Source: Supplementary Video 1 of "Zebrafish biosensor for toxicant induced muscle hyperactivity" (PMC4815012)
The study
The authors make transgenic zebrafish embryos that carry fluorescent reporters, expose them to chemicals known or suspected to affect motor function, and test how the skeletal muscle and the reporters respond.

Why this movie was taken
It is an example of the confocal time-lapse recordings used to follow muscle calcium in living embryos. The line is Tg([-505/-310]unc45b:GCaMP5A), which expresses the calcium sensor GCaMP5A in skeletal muscle (green, brighter when calcium is higher). In the paper's matching figure, green is merged with the bright-field transmission image (grey) in a lateral view of the trunk at about 3 days post-fertilization. Embryos were embedded in 0.5% low-melting agarose at 28 °C without anaesthetic, so they may move. The recordings were made with one time point every 2.5 min for 16 h; whether this file keeps that spacing is not stated. The treatment of this embryo (solvent control or a chemical) is not stated. No clock or scale bar is given.

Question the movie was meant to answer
How does the calcium signal in the trunk muscle behave over time, and where?

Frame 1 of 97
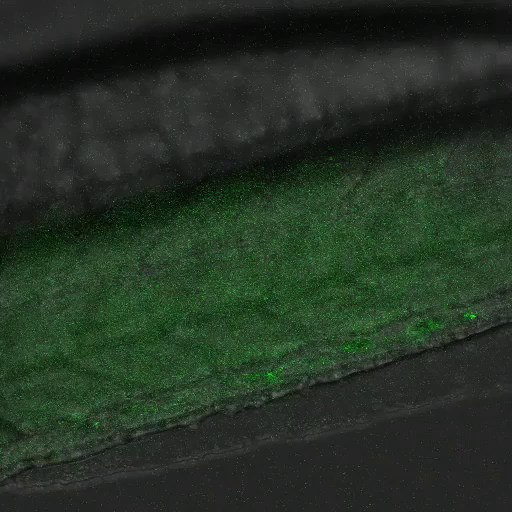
The trunk muscle of a roughly 3-day zebrafish is a series of myotomes, blocks of striated fibres separated by connective-tissue septa. In zebrafish generally, motor neurons release acetylcholine onto these fibres, the fibres depolarise, and voltage sensors in their membrane open ryanodine receptors on the sarcoplasmic reticulum. The released calcium frees actin for myosin, and SERCA pumps then return it to the store. The unc45b fragment, from a myosin-chaperone gene, drives GCaMP5A in these fibres, so its brightness reports cytosolic calcium, although it also depends on sensor amount and focus. A twitch lasts well under a second; if frames are minutes apart, the movie will follow resting calcium and prolonged rises, catching single twitches only by chance.

Here the muscle seems to be at rest: GCaMP5A gives a weak, diffuse signal throughout the myotomes, with no fibre or block standing out. The unlabelled, dark-edged cylinder alongside is probably the yolk extension, which would make the opposite margin, bordered by a thin fin fold, dorsal. A row of small, brighter patches lies just inside that margin. They could be marginal fibres with higher calcium or more sensor, or autofluorescent pigment cells; whether they fluctuate will help distinguish these.

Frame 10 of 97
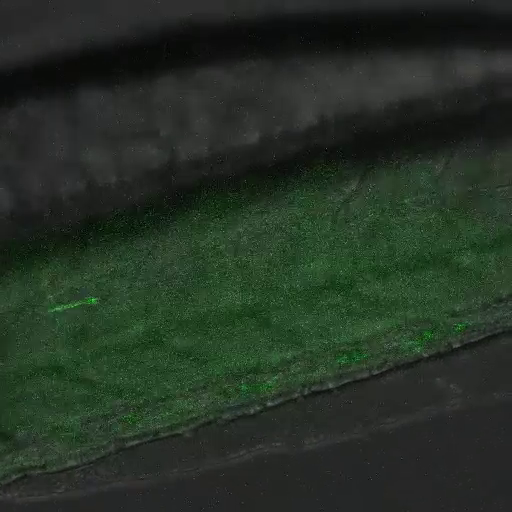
A single muscle fibre has probably raised its cytosolic calcium while its neighbours stay at rest. GCaMP5A now marks one thin streak running along the body axis, as a fibre would, deep within the myotomes. It was absent one frame earlier, so the onset is abrupt. One end is slightly brighter, perhaps because calcium is higher there or the fibre tilts through the focal plane.

A swimming command would be expected to recruit many fibres together, since a zebrafish motor neuron usually contacts several. A lone fibre therefore hints at a local cause, such as spontaneous store release or membrane leak, though a briefly sampled twitch remains possible. Whether it stays bright will separate a transient from sustained overload.

The marginal patches keep their places as the trunk shifts slightly, with only modest flicker. That favours a stable source, such as pigment-cell autofluorescence or high sensor content, over calcium transients.

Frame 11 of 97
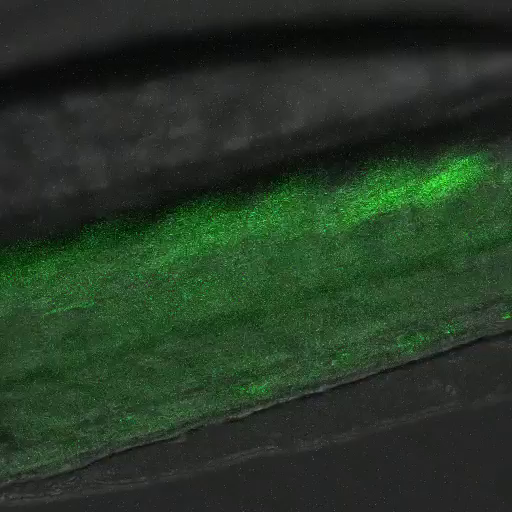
Many fibres in the ventral muscle have probably raised their calcium together. GCaMP5A, near baseline one frame earlier, now shines along the myotome edge beside the presumed yolk extension. The rise spans several segments but is uneven, strongest in a block toward one end, while the dorsal muscle stays dim. In zebrafish, caudal primary motor neurons supply the ventral myotome, so a burst of motor drive could recruit fibres this way, with acetylcholine triggering store release in each.

The embryo also shifted: the septa blurred and the margin moved, so movement or refocusing may contribute to the signal. The band follows the body axis, which makes a purely scan-timed slice of a twitch less likely. One frame cannot distinguish a brief contraction from a sustained rise.

The lone fibre has faded to a thin trace, favouring a transient over overload, though defocus could also dim it. The marginal patches mostly persist, again suggesting a source independent of this activation.

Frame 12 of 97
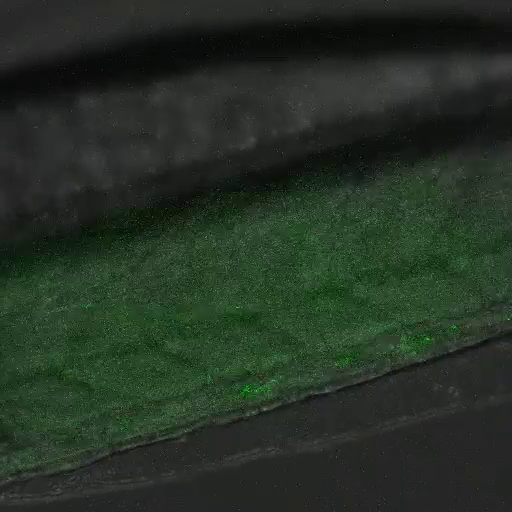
The ventral fibres have returned their cytosolic calcium to near rest, so the previous rise was a transient rather than an overload or contracture. The GCaMP5A band beside the presumed yolk extension has disappeared along its whole length, including the brightest block, leaving the weak signal seen throughout the myotomes. SERCA probably pumped the calcium back into the sarcoplasmic reticulum, helped in fast fibres by buffers such as parvalbumin. In the trunk of younger zebrafish embryos, calcium rises during spontaneous contractions decay in 1–2 s (PMC6862566), so one frame interval, if minutes long, gives only an upper limit on the duration.

The dorsal margin and fin fold barely moved as the band vanished, which makes sideways displacement a poor explanation, though a change in focal depth remains possible. Recovery fits a brief burst of motor drive, but does not prove a neural trigger. The lone fibre has also nearly faded to background, while the marginal patches stay in place, again independent of the muscle's fall.

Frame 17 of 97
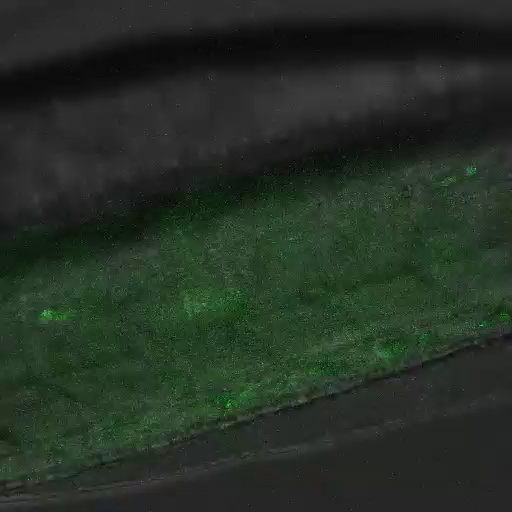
The trunk muscle has gone from near-uniform rest to scattered local activation, probably a few fibres or small groups raising their calcium independently. GCaMP5A stayed low through frame 14. At frame 15 a compact spot flared deep in the myotomes while the whole trunk slid headward by about 6% of the field's width, as a contraction caught in progress would do; one frame later the spot was gone and the trunk was sliding back. Now a short streak has appeared, with a broader, fainter patch further along the trunk and small spots at the presumed ventral edge.

Once the sliding of the trunk is allowed for, the streak lies where the lone fibre lit at frame 10, so the same fibre or a close neighbour has probably fired again. A fibre that is unusually excitable or leaky would do this more readily than one recruited by chance. The broad patch could be several neighbouring fibres or one lying out of focus. The scattered pattern differs from the earlier ventral band and fits isolated store release or activation of single motor units better than a coordinated swimming command.

The small ventral spots are too compact to be whole fibres along the body axis, so they may be fibres cut obliquely or another stable source. The marginal patches travel with the trunk and persist, as expected of an attached, stable source.

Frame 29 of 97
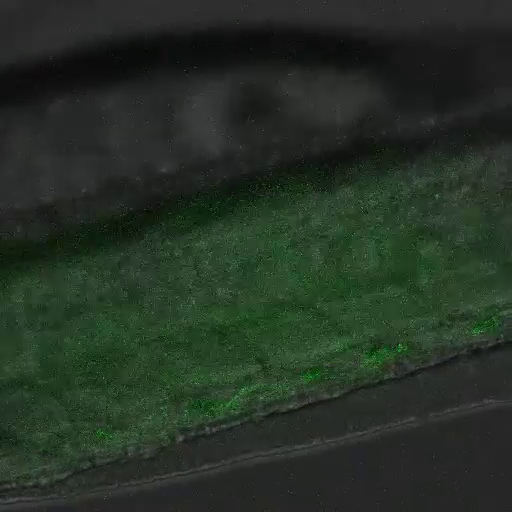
The trunk muscle has returned to rest: the deep flares were gone by the next frame, and GCaMP5A stays diffuse in the myotomes through the rest of the interval, so those fibres probably had brief, isolated calcium rises that SERCA cleared. The small ventral-edge spots near the tail end lasted longer, still visible at frame 21 before fading, and another tiny spot sat at the mid-trunk ventral edge around frames 20–27. A stable source moving in and out of focus, or prolonged local calcium elevation, would explain them better than twitches.

The larger change is in the yolk. The yolk extension's rounded tip has come into view and drawn back headward by about a sixth of the field's width between frames 24 and 29, while the dorsal patches slid by only about 3%. The largest step is the last one, when a dark patch also opened within the pale yolk near the tip. In zebrafish this structure normally shrinks over days as yolk is consumed, so ordinary resorption is probably too slow if frames are minutes apart. Yolk withdrawing or rearranging inside its envelope, or a local roll of the ventral body, fits better. A tip here also suggests that the tail lies beyond it. The dorsal patches persist, some a little brighter, still favouring a stable source.

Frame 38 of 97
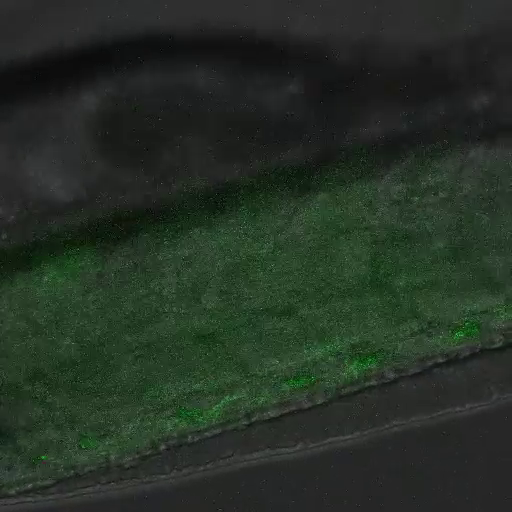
The yolk extension is losing its transparency, which is the main change while the trunk muscle stays mostly at rest. Its tip first crept headward, with two pale lobes separated by a dark band. Between frames 37 and 38 a broad dark interior replaced the lobes: mid-yolk transmitted brightness fell by about a third and only the most headward part stayed pale, while the tip drew back just slightly and the marginal patches hardly moved. Normal yolk consumption could not do this in one step. Yolk contents becoming opaque or mixing within the envelope would fit, as would a local tilt of the ventral body; whether the pale lobes return will help decide.

Two weak local calcium rises interrupt the rest. GCaMP5A brightened faintly in mid-myotome at frame 30 and was gone by frame 32, probably a brief rise in a few fibres. Now a broader, diffuse patch has appeared in the ventral muscle nearer the head, absent one frame earlier. Its soft edges suggest several weakly activated or out-of-focus fibres. It arose in the same frame as the yolk change, so a contraction might have disturbed the yolk, or a change of focus might have contributed to both.

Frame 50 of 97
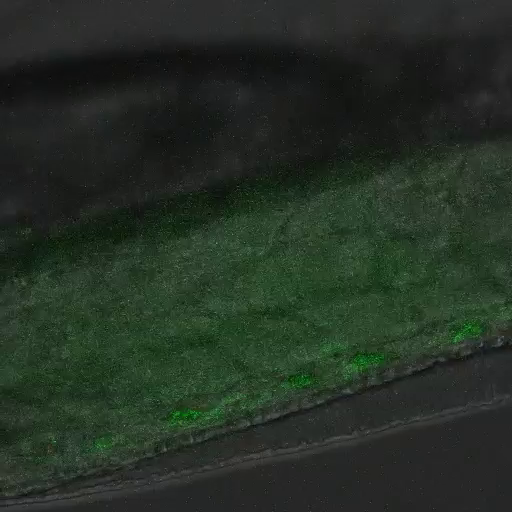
A few muscle fibres midway across the trunk probably raised their calcium, this time with a slower recovery than most earlier events. GCaMP5A lit a thin axial streak with a kinked, brighter end at frame 42; the kinked end stayed bright at frame 44, was faint by 45, nearly lost by 46 and is gone now. The kink could mark adjoining fibres meeting at a slanted septum, or a fibre calcium-loaded mainly at one end. If frames are minutes apart, the fading is too slow for one twitch and its SERCA-driven recovery. Repeated firing, a prolonged store release or a leaky, stressed fibre fits better, though focal drift could help dim it.

The headward ventral patch narrowed toward the muscle edge at frames 39 and 40, while the trunk slid tailward, and was gone by 41 as the trunk slid back. That fits a sustained or repeated local contraction that then relaxed. The yolk did not recover with it: it darkened further and more headward, its outline blurred, and it has stayed dark, so muscle contraction was not holding it in that state. A lasting loss of yolk transparency or a lasting tilt remains.

The dorsal patches persist. Resting GCaMP5A elsewhere shows no rise; since frame 1 it has drifted down by about a quarter, which bleaching or less sensor would explain at least as well as lower calcium.

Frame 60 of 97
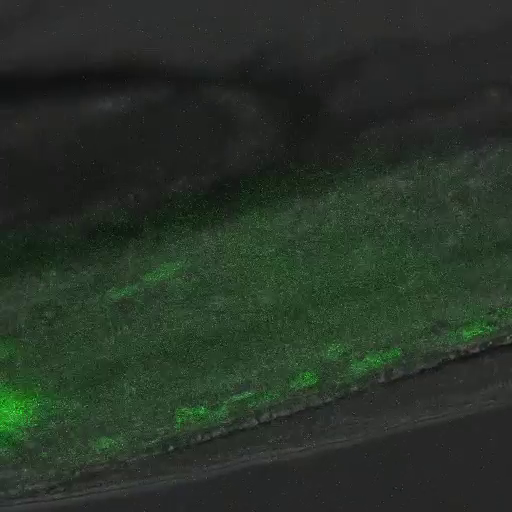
Two separate groups of headward muscle fibres have probably raised their calcium after a mostly quiet stretch. GCaMP5A, near rest at frames 58 and 59, now flares strongly in the dorsal muscle where it leaves the field, while a weaker, two-part axial streak marks ventral fibres near the yolk. A fainter two-part streak had appeared at nearly the same place at frame 51 and was gone at 52, so these ventral fibres have probably fired more than once. The flare's soft halo suggests several fibres or a source outside the focal plane; the broken streak could be fibres meeting at a septum. In zebrafish, different motor neurons supply dorsal and ventral muscle (PMC3570319), so a shared motor burst could link the two, though coincidence is possible. The yolk outline and the tissue beyond its tip changed in the same step, consistent with contraction or refocusing, but the margin moved too little for sideways displacement to have brought the flare into view.

At frame 54 the dorsal patches merged into a brighter band as the muscle took on an axial texture and the ventral tissue was redrawn; all of this had reversed by frame 56. A brief contraction with activation of dorsal marginal fibres would explain it, and a momentary tilt could contribute, so my stable-source reading of the patches may not cover all of that signal.

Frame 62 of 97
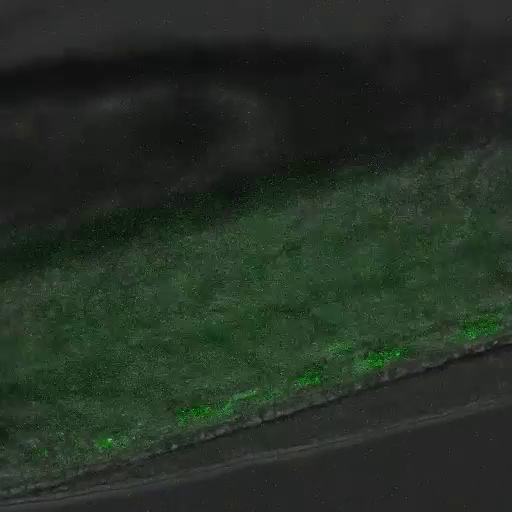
Both headward groups of fibres have brought their calcium back to near rest, so the dorsal flare and the ventral streak were transients rather than lasting overload. The movie repeats the previous image at frame 61, so the whole fall lies within one recorded interval. GCaMP5A is now weak and diffuse at both sites, without the remnant that lingered after the kinked streak around frame 44. SERCA reuptake probably cleared the cytosol, although the sampling gives only an upper limit on how long this took. That both ended in the same interval is compatible with a shared motor burst, but it cannot establish one, since independent brief events would look the same.

The dorsal margin shifted only slightly, too little to carry the broad flare out of view. The yolk outline and the tissue beyond its tip have returned to how they looked before the flare, as expected if a contracted trunk relaxed; a focus change could still account for part of the dimming. The marginal patches did not fall with the muscle; the small headward ones even look more compact and distinct. This again separates most of their signal from these transients, and better focus could explain the sharpening without any calcium rise.

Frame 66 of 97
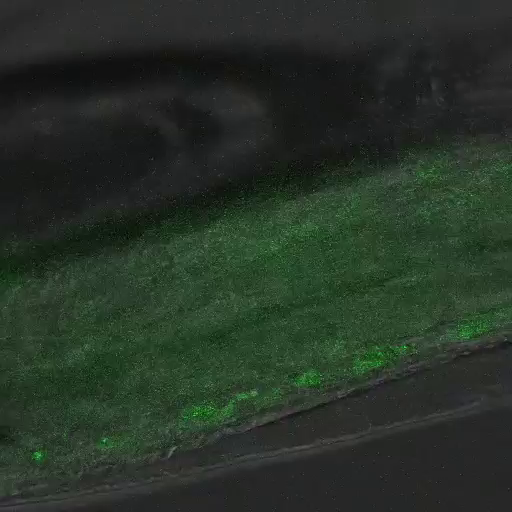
The trunk muscle stayed at rest through frame 65, then the embryo probably began a weak contraction between frames 65 and 66. Several tissues change in that one step: the myotomes show clearer axial striping, lobes reappear inside the yolk extension, texture emerges in the tissue beyond its tip, and the fin fold is redrawn, while the dorsal margin moves little sideways. A similar view appeared at frame 54, and again in part with the headward flare at frame 60, and both reversed by the next new image. That makes a passing shift in posture more likely than a lasting roll or a slow drift in focus.

GCaMP5A is also modestly brighter in a broad ventral band, with a small patch near the ventral edge toward the tail. Ventral fibres could have raised their calcium together, as in frame 11, but this signal is weaker and more diffuse. A new optical section through fibres with more sensor would look similar, so I would not count it as activation unless it fades while the new view holds.

The dorsal patches persist but look softer, and the most headward one is brighter and more compact, as expected if stable sources were sectioned at another depth.

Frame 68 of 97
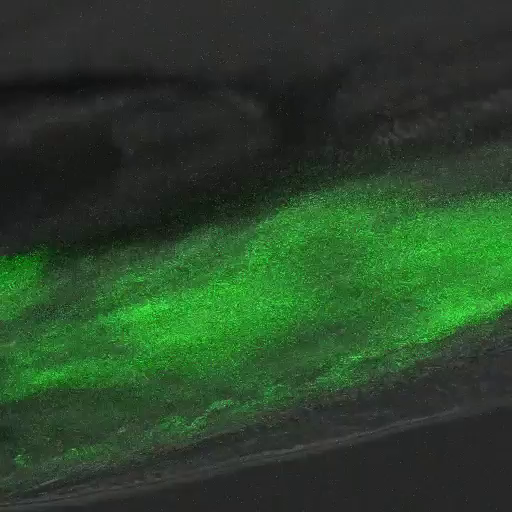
The trunk muscle has gone from near rest to its most widespread activation so far, with fibres in many segments, dorsal and ventral, probably raising their calcium together. GCaMP5A is far brighter through most of the myotomes, continuous toward the tail but broken into axial blocks toward the head. Motor drive reaching many motor neurons, as in a swim or struggle, would explain this breadth better than store release in isolated fibres.

The body moved too: toward the tail the bright muscle's ventral edge lies closer to the dorsal side, the fin fold shifted and the yolk lobes blurred. That fits contraction bending or rolling the trunk. A new optical section could explain the patchiness, but hardly so large a rise alone. Dim areas may be unrecruited fibres or tissue outside the focal plane.

Because the view changed, frame 66's faint ventral band remains unresolved. The tailward marginal patches are now lost in a bright dorsal strip, so they cannot serve as a stable reference here.

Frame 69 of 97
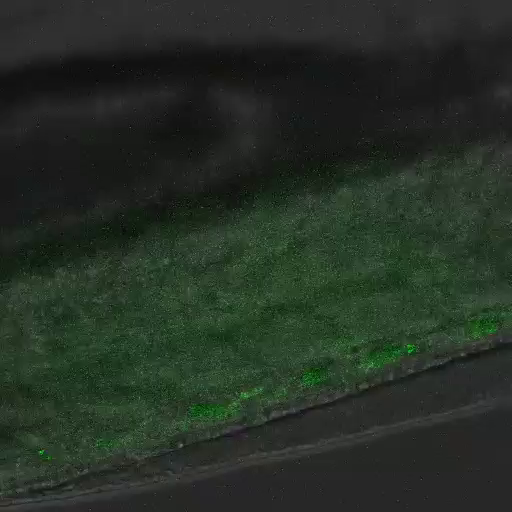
The trunk muscle has brought its calcium back to near rest in every segment in view within one frame, so even this widest activation was a transient, not a contracture or overload. GCaMP5A is again weak and nearly even from dorsal to ventral, without lingering fibres or blocks. This fits a swim or struggle ending: motor drive stops, the fibres repolarise, and SERCA refills their stores. The sampling still gives only an upper limit on the duration.

The muscle has also regained its ventral breadth toward the tail, and the dorsal edge is sharp again, as expected if a contracted trunk relaxed. The yolk lobes and the texture beyond the yolk tip have gone, and the ventral view closely matches frame 65, so the embryo has settled back into nearly the posture it held before this bout. The faint ventral band of frame 66 went with that view, so whether it was calcium or sectioning stays open.

The dorsal patches stand out again as separate spots while the bright strip around them is gone, so the strip was probably mostly fibre calcium. Several patches also look dark in transmitted light, which strengthens the pigment-cell reading without proving it.

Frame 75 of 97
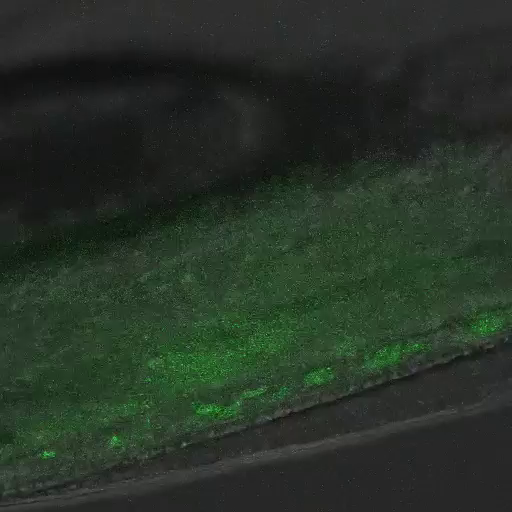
The trunk muscle stayed at rest through frame 74, then a broad group of dorsal fibres probably raised their calcium together between frames 74 and 75. GCaMP5A now marks a diffuse axial patch just inside the dorsal patches, strongest near its headward end and fading tailward, with a weaker glow in dorsal muscle further toward the head. Ventral fibres stay dim. In zebrafish, middle primary motor neurons supply dorsal muscle, so their firing could produce this pattern, although a local muscle-intrinsic rise remains possible.

In the same step the yolk interior darkened, the fin fold softened and the muscle texture changed, while the dorsal margin barely moved. A contraction could have tilted the body, or a new focal depth could have exposed fibres with more sensor; prompt fading in this view would favour calcium.

The dorsal patches persist but look less dark in transmitted light, which makes my pigment-cell evidence from frame 69 weaker and focus-dependent.

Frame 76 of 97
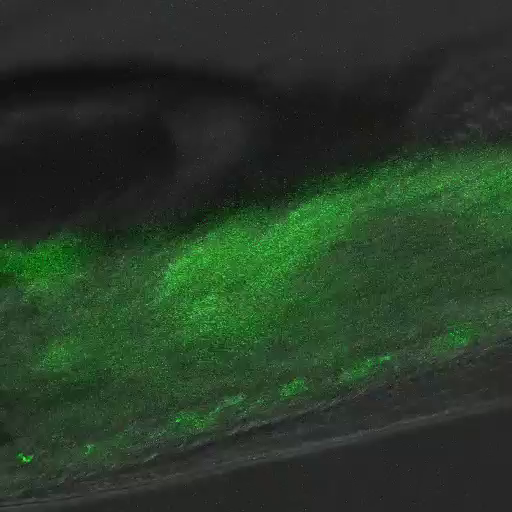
The trunk muscle has switched its activity from dorsal to ventral within one frame, probably as a new burst of motor drive recruited ventral fibres. GCaMP5A is bright along the ventral muscle from mid-trunk toward the tail, with a separate block nearer the head and dim muscle between them, while the dorsal patch of frame 75 has gone. The main block's headward edge slants tailward as it nears the yolk, as the ventral arm of a chevron-shaped myotome would, so whole ventral segments may have fired while others were spared. Store release in isolated fibres would not readily produce this.

The dorsal marginal patches all moved headward and slightly dorsally together, and the yolk interior changed, so the trunk slid and perhaps tilted, as a contraction could cause. That shift is too small to carry the dorsal signal to the ventral edge. The dorsal fading favours a calcium transient, though the view did not hold steady enough to settle it. The patches themselves persist, again independent of the muscle.

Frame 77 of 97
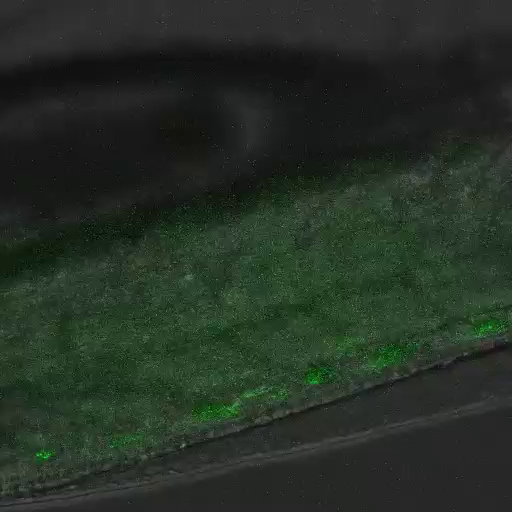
The ventral fibres have brought their calcium back to near rest within one frame and, with motor drive probably over, the trunk has relaxed. GCaMP5A is weak and even across the myotomes, with both ventral blocks and the small headward spot gone, so whole segments recovered without contracture.

The dorsal patches have slid tailward and slightly ventrally, almost fully reversing the shift at frame 76. The spacing along the row shows no consistent change, so the row moved mainly as a unit: the trunk slid back rather than visibly stretching here, as if pulled by contraction elsewhere and then released. The yolk and the tissue beyond its tip again look as they did at frame 74, before both activations. The dorsal muscle did not brighten again as the trunk slid back, which strengthens the reading of frame 75 as a calcium transient.

The patches are more compact and brighter while the muscle is dim, and the dorsal skin edge is crisper, so better focus probably explains their gain rather than calcium.

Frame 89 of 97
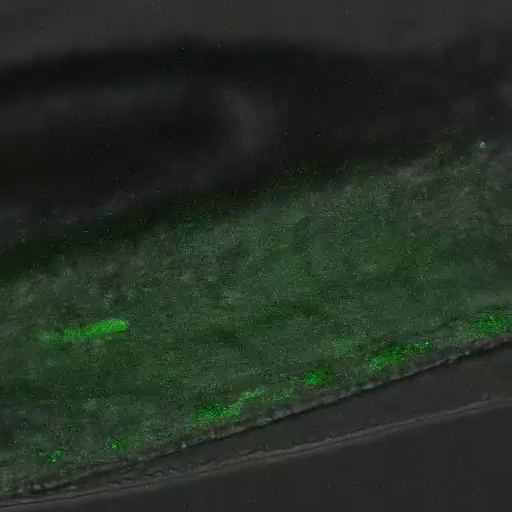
One muscle fibre has probably entered a prolonged high-calcium state while its neighbours stay at rest, the most persistent rise in a fibre so far. The myotomes were quiet through frame 80. GCaMP5A then brightened faintly at frame 81, mainly in the tailward part of this mid-trunk, headward fibre, filled a club-shaped axial streak by frame 82 at about four times the neighbouring signal, and has remained bright in every frame since. The streak slid with the marginal patches and returned with them, so it belongs to the tissue, and the unchanged neighbours make refocusing alone unlikely. It lies in line with, and mostly just tailward of, the lone fibre of frame 10, so this stretch of muscle may be prone to such rises.

If frames are minutes apart, normal SERCA uptake would have cleared a single twitch long ago. Repeated firing between samples is possible, but a membrane leak, failing reuptake or a damaged fibre fits one isolated cell better. The headward end is now thinning and patchy while the blunt tailward end stays bright, so calcium may enter or linger mainly there, perhaps near a septal attachment. The thick end could be local contracture, though tilt could look similar.

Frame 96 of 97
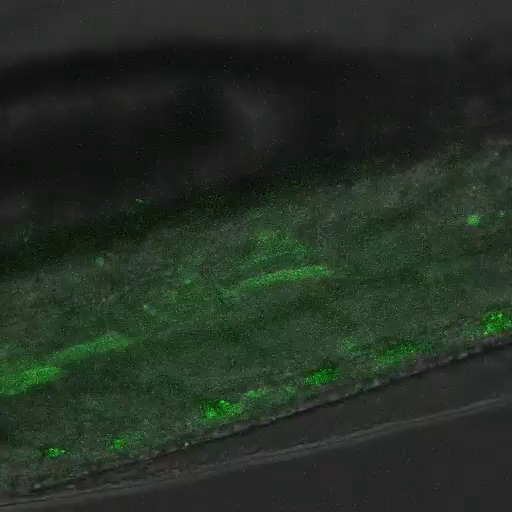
Several muscle fibres have now probably entered prolonged calcium elevation, after the lone fibre of frame 89 lost its signal. GCaMP5A dimmed along that fibre at frame 90 and was near background by frame 92. Permanent overload is therefore unlikely: the fibre may have restored its calcium, although rupture with loss of sensor, or a changed focal plane, would look similar.

Other fibres then took over in turn. A streak lit near the tail end at frame 92 and was gone at 93, when a short streak arose in mid-trunk ventral muscle. By frame 94, two adjoining headward streaks, a longer mid-trunk fibre and a diffuse ventral patch were bright together, and all persist at frame 96. Earlier group activations cleared by the next new image, so if frames are minutes apart, repeated firing or impaired calcium clearance fits better than one twitch.

The tissue texture also changed at frame 94, so a new section through sensor-rich fibres remains possible. However, the headward streaks then broadened while their peak fell by about a third and a neighbouring diffuse patch faded, and the long fibre held steady. Such unequal behaviour suggests that calcium is still changing from fibre to fibre.

